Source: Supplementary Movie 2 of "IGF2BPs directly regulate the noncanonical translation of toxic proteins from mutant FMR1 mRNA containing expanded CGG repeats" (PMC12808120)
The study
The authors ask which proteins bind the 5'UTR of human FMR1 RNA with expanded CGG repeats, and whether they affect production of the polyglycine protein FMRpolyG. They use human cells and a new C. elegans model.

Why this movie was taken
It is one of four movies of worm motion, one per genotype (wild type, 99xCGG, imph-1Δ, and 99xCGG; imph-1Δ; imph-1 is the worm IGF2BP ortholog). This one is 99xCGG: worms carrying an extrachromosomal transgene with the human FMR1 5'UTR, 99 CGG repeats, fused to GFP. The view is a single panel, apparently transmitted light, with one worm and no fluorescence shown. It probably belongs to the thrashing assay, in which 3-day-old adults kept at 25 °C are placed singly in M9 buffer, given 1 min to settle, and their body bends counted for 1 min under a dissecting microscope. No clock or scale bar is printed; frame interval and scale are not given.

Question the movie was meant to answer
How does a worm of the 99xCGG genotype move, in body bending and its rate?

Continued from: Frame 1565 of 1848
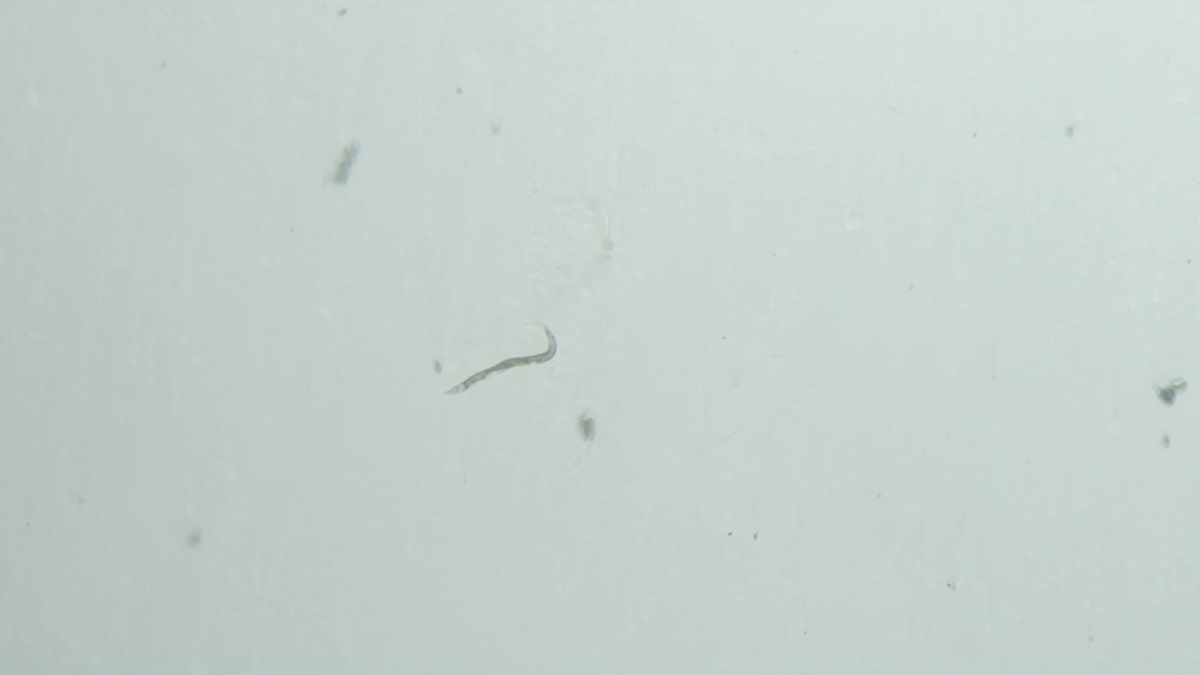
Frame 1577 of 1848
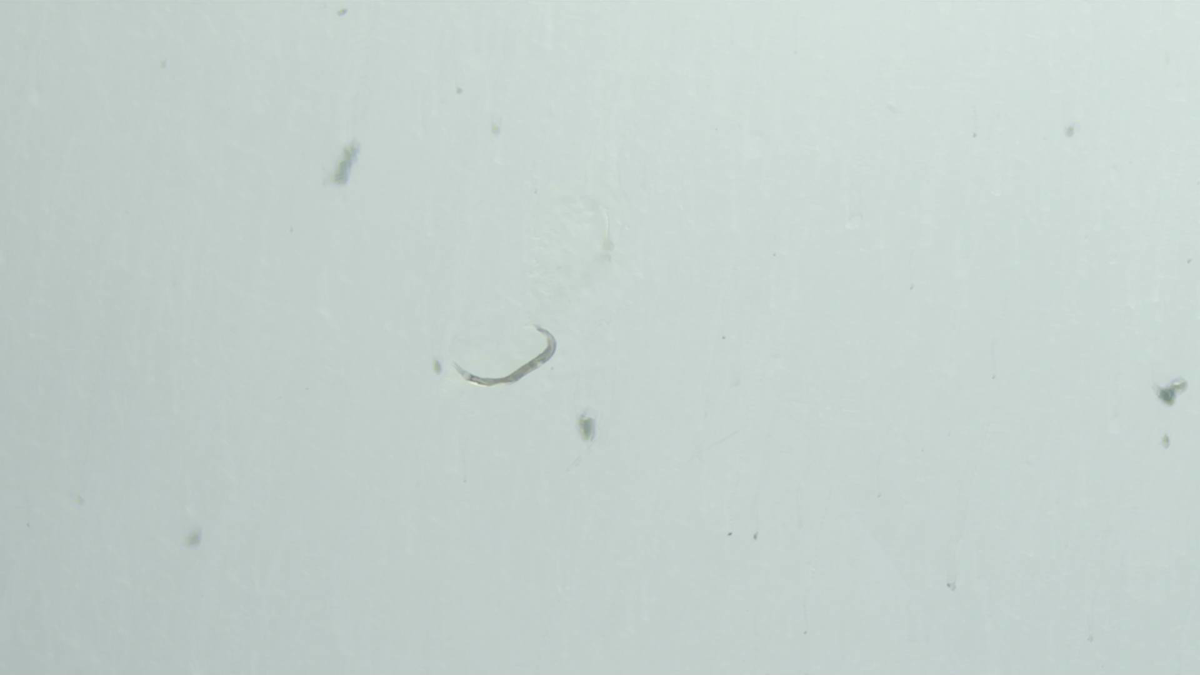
The worm makes another quick stroke, contracting anterior muscle on the same side that already holds the tail hook. The head swings from almost in line with the trunk into a broad curve reaching well into the anterior body, and nearly all of this is done within ten frames, about a third of a second on my one-minute guess. The anterior motor circuit can therefore still drive a fast bend late in the recording. The curve is somewhat shallower at the head than in the early strokes to this side, so some late decline in strength cannot be excluded.

The tail hook stays at about 100 degrees on its usual side while the head bends, so the posterior contraction is held independently of this stroke. The faint counter-bend in the trunk disappears, leaving essentially one C-shaped curve. This is the same passing phase as before, a head bend to the hook side added to a fixed tail bend, rather than a swimming stroke in which the whole body reverses. The worm gains no clear ground.

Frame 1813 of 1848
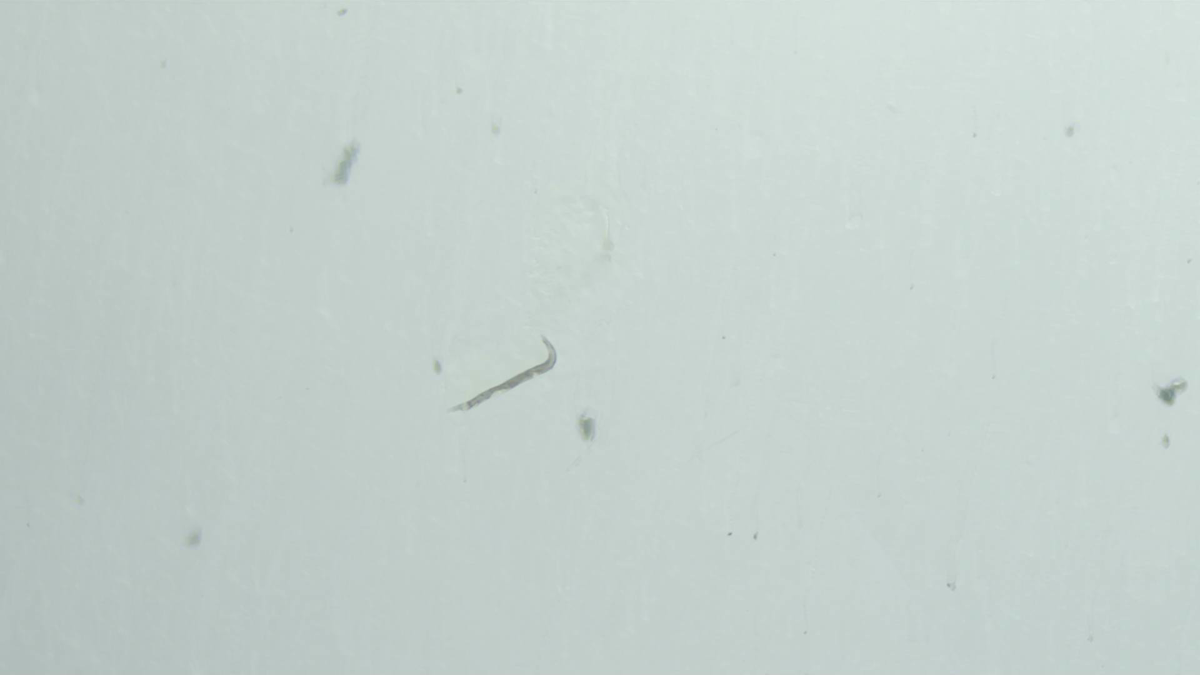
The worm shifts contraction to the opposite side of its anterior body wall and keeps alternating to nearly the end of the recording. The head makes about four full cycles in these 236 frames, with two further swings that stop near the straight position (around frames 1625 and 1741), so the beat is irregular but not lost. It ends nearly in line with a straight trunk, its tip slightly cocked toward the tail-hook side.

For roughly the first half of this interval the mid-body holds a bend to the hook side through several head swings, then flattens in place. It does not visibly travel back into the tail hook, which again suggests that waves are lost around mid-body. The hook stays between about 95 and 105 degrees and never changes side. It changed more in earlier stretches, so it can be adjusted, but here the posterior contraction simply persists.

The tail shifts mostly sideways, with little forward gain, so thrust stays weak. Waves that start at the head, fade halfway and leave a hooked tail are a likely reason, though one animal cannot tie this to the repeats.

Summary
C. elegans moves when motor neurons contract body-wall muscle on one side while the other side relaxes. Bends passed along the body push against the fluid or surface. This 99xCGG adult bends its head from side to side throughout, about 34 cycles in 1848 frames, typically one per 53 frames (about 0.55 per second if the movie runs at 30 frames per second, which is a guess supported by all four movies being close to 1850 frames long). Each bend starts at the head and travels back, reaching mid-body about 20 frames later, but it shrinks as it goes and is nearly gone in the rear third. The tail end holds a hook, usually 80–110 degrees, that never changes side; its brief flattening around frames 425–450 coincides with the body tilting out of view. The body is S-shaped most of the time and near C-shaped only when the head swings to the hook side. The worm turns toward that side and advances about half a body length in all, so little of the bending becomes net travel.

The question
The movie answers it for this animal. The front half alternates sides with quick individual swings (mid-swing in about 9 frames) at a slow, somewhat irregular rate, while the rear stays bent to one side (frames 1, 417, 509, 1029, 1813). The study's wild-type movie shows about 87 cycles in a similar number of frames (one per 21 frames), with bends that reverse along the whole body, tail included. This worm therefore bends at about 40% of that worm's rate, and its wave is shorter, about 0.9 body lengths against roughly 1.6. In other work, low-viscosity swimming has a longer wave and faster bending than crawling (PMC4277086), and wild-type worms crawl forward at a main rate near 0.47 cycles per second (PMC7986531), so this front-body rhythm is closer to a crawl, although the other three worms swim. The imph-1Δ worm makes about 68 cycles and the 99xCGG; imph-1Δ worm roughly 58, and both reverse their tails. That fits a repeat-linked defect that loss of imph-1 eases, but these are single animals; bend counts across many worms are needed.

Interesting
First, the posterior hook never changes side. This could mean uneven motor drive, mosaic transgene expression, or damage or posture peculiar to this animal. I am confident of the bias but unsure of its cause. Tracking curvature across many worms, with GFP mapped per cell and an integrated line for comparison, would test it.

Second, waves start strongly at the head but die out around mid-body, and the mid-body and rear trunk often hold slow bends instead (for example frames 829–977 and 1281–1497). I am confident of the fading and unsure of the reason: failing stretch feedback, weak posterior neurons or muscle, or surface contact. Muscle calcium imaging along the body in deep fluid would separate these.

Third, the rhythm is irregular. Mid-swing speed is similar in both directions, so unevenness comes from held bends and incomplete swings (frames 485–493, 1337–1405, 1741), and head bending becomes about a quarter shallower from the first to the last part of the movie. This might reflect unstable rhythm generation or fatigue; my confidence in the cause is low. Longer recordings with optogenetic stimulation of motor neurons could distinguish neural from muscle causes.

